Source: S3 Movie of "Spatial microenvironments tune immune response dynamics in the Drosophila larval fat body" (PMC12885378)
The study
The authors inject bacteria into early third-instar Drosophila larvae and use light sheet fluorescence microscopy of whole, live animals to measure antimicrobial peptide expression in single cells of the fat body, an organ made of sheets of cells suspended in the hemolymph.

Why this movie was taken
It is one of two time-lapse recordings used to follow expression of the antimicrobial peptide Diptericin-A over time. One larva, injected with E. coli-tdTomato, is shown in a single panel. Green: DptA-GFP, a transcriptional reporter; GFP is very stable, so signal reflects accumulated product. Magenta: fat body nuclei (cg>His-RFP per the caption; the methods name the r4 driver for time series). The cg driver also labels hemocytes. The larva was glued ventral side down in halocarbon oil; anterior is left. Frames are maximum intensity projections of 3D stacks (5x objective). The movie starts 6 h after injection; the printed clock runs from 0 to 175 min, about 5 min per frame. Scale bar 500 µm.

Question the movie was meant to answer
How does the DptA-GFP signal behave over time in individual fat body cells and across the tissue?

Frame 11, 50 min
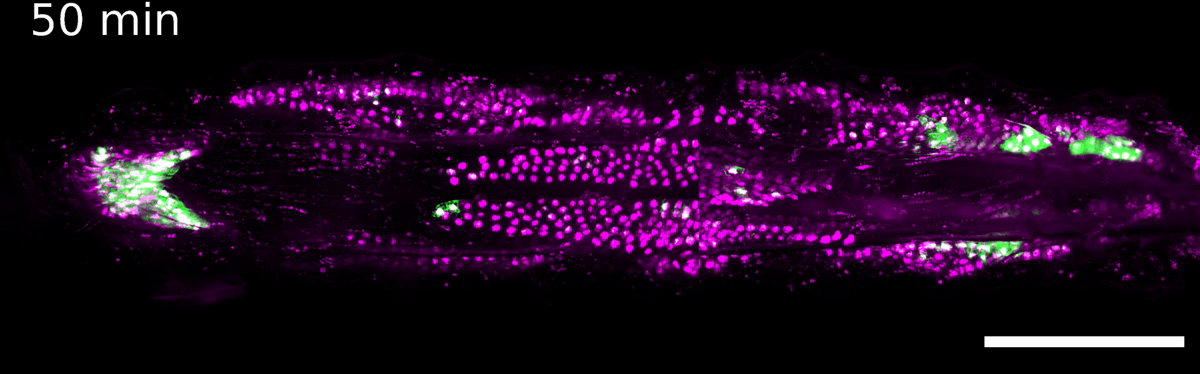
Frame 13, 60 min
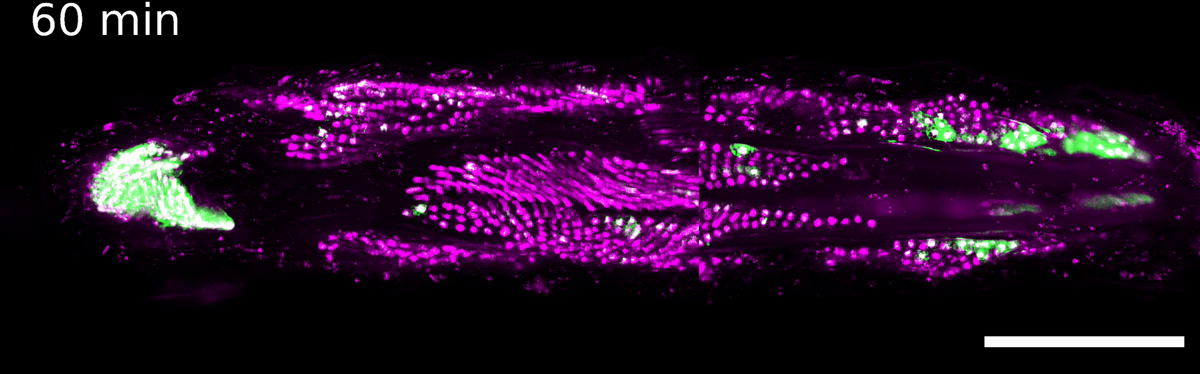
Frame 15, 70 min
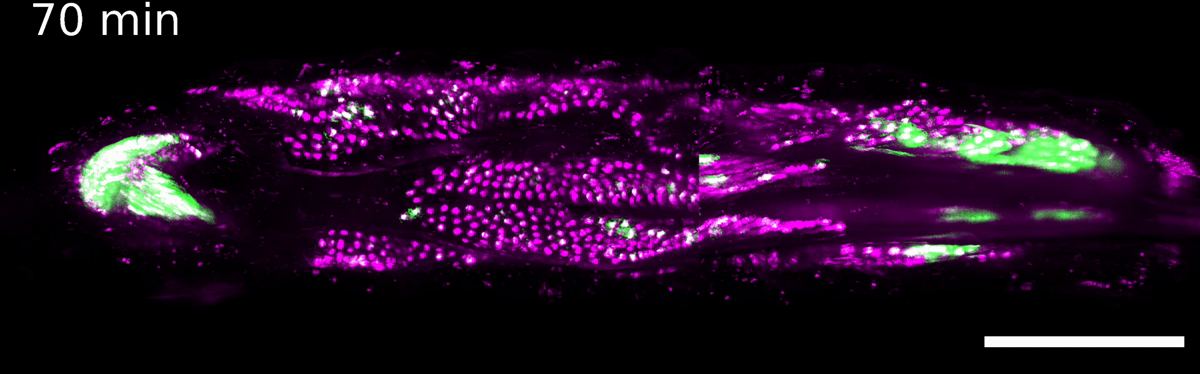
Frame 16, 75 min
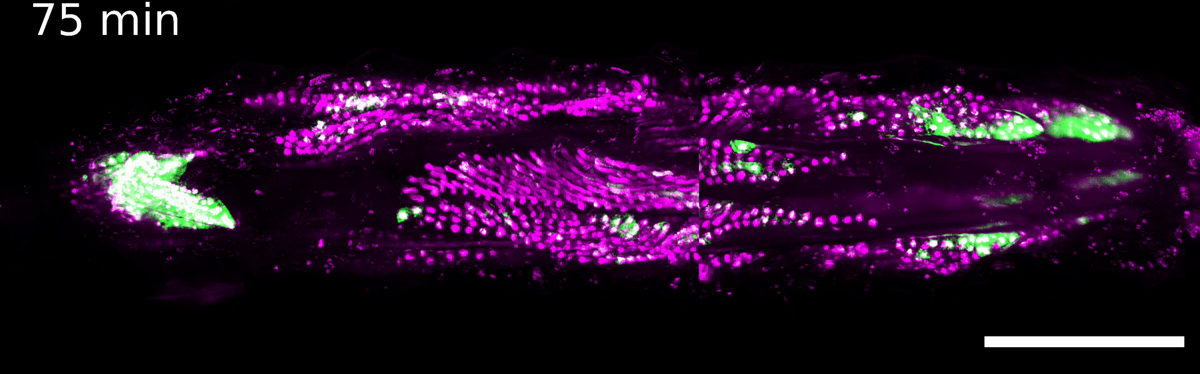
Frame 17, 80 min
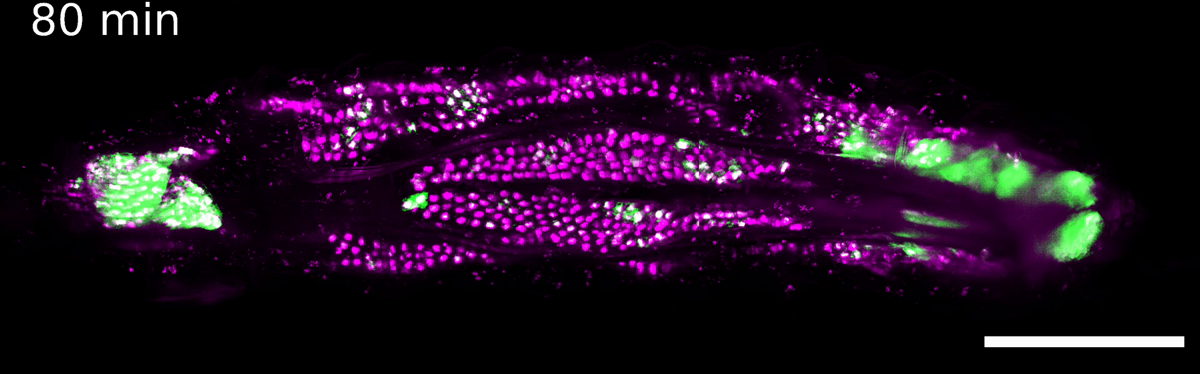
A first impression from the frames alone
A sharp, persistent inner/outer boundary of DptA output within a single posterior sheet. Seen: in the settled frames from 100 min, GFP-saturated cells line the inner margin of both sheets. Many nuclei in the outer rows, a cell or two away, stay dark to 175 min, most clearly in the opposite sheet; some outer cells of the brighter sheet are intermediate and show only a thin mesh. Both sheets share the pattern, so it is not a quirk of one side. Inference: the inner face may meet more hemolymph flow or bacteria. Alternatively, the outer rows may be a second, separately specified layer of fat body or another driver-positive cell type. A boundary this steep is hard to explain by freely mixed ligand alone.

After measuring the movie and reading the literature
Upper edge of rear fat sheets glows most
In two infected fly larvae, cells near the midline-facing edge of all four rear fat-body sheets counted held more of an antimicrobial peptide reporter than cells a few rows further out, as a graded band rather than a sharp border; why is untested.

What could not be tested comes first. The movies are projections, so no single optical sections were seen. Cells were not tracked row by row. No experiment examined here scores uninfected or heartless larvae across the sheet. The cause of the pattern is therefore untested.

The larval fat body answers bacteria unevenly, and the source paper shows this from head to tail. The question was whether one rear sheet is itself divided, bright inside and silent outside.

The difference is real in 4 of 4 rear sheets from two larvae. In this movie's last frame, median reporter falls from about 190-240 near the inner margin to 5 or less in the outermost rows, while nuclear label stays bright as far as 40 pixels out. Restricting the test to bright nuclei keeps the correlation (-0.72, n=43; -0.52, n=30). The second larva shows the decline in all four regions counted (-0.61 to -0.78), although its outermost nuclei are dim in both colours, so depth loss contributes there. A third larva, at 24 h, shows it in one of two views measured.

The claimed sharpness is not upheld. At the end, 28 of 62 and 14 of 41 nuclei are intermediate, and a typical dark nucleus sits two to two and a half cells from a bright one. The clipped green display steepens the edge. Against this, a few bright and dark cells do lie side by side, two to seven pairs per sheet and frame. Persistence holds for the outermost rows. One of the two sheets fills outward slightly, but the largest change spans a body movement, so I do not claim a moving front.

What is the inner margin? In a 3D side view the sheet hangs down the flank, its green edge uppermost and its membranes continuing into a dim lower part. Inner therefore probably means dorsal, which makes two superimposed tissues unlikely. The paper's caption says 'posterior-dorsal', and its map of an uninfected larva puts the posterior cell cluster above another one. That this matches the reporter edge is inference.

An intrinsic difference is the better explanation, at about 60%. Local bacteria or flow, at about 20%, fits less well, since rear bands survive loss of the heartbeat and receptor overexpression without infection gives the front-and-rear pattern. Those tests were scored along the body axis only.

Fig 3A shows the band, but the text I read and searched never compares rows within a rear sheet. The nearest paper is the source itself. What is left is a small refinement: a count across rows. Re-plotting tracked posterior cell rates against dorsal-ventral position would test it.

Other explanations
1. Local flow or bacteria at the inner face. For: the margin faces the heart, and bacteria are dense in the posterior midline (S6; Fig 4F). Against: posterior enrichment persists without a heartbeat (N=5 in the paper), and the one image, Fig 4L, still shows paired posterior bands; receptor overexpression without bacteria gives the U shape. All scored along the body axis only, so not excluded for this axis. About 20%.
2. Two layers or another driver-positive tissue superimposed. Against: outer nuclei (bins to 40 px) are as bright as inner ones and lie in the same lattice; S1 membranes look continuous in side view. Not tested: optical sections, ploidy. About 7%.
3. Imaging artefact as main cause (depth loss of green, glow, display clipping). Against: the correlation survives magenta matching in both S3 sheets. For: outermost S2 nuclei and the last 2 in the lower S3 sheet are dim in both channels; 488 nm light scatters more than 561 nm (established knowledge); clipping steepens edges. Main cause about 8%; contributes to apparent sharpness, very likely.
4. Chance alignment of random cell differences. Against: 4 of 4 sheets agree, but from only 2 larvae. About 5%.

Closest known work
PMC12885378 (opened; the source, and the nearest): same reporter, same posterior enrichment, 'posterior-dorsal', wide spread of posterior rates, intrinsic cause, dorsal posterior transcriptome cluster. Left as new: only a count across the rows of a posterior sheet, showing a graded inner-to-outer fall in 4 of 4 sheets (2 larvae).
PMC12852179 (opened at selected passages): abd-A/Abd-B and Wnt make abdominal adipocytes differ from thoracic ones and vary between neighbours. Differs: lipid metabolism, mainly anterior-posterior, no AMP readout or dorsal edge in the passages read.
PMC11429692 (preprint of the source; not opened, listing only).
PMID 19482944 (not opened; known only from a reviewer's comment): Dpt-Cherry U shape after oral Ecc15.

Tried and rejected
Distance from the innermost detected nucleus was contaminated by midline hemocytes (upper sheet gave no clean gradient) and was replaced by hand-drawn margins. Duplicate frames: none. Depth loss: not supported in S3 by magenta matching; not tested that way in S2. S1 frame 30: no simple gradient. Outward spread of the boundary: withdrawn as a general claim, because it shows in 1 of 2 S3 sheets and is confounded by movement. 'Steep boundary': not upheld on medians, though 2-7 abrupt bright-dark pairs per sheet and frame exist. Searches for an inner/outer AMP pattern found nothing beyond the source.

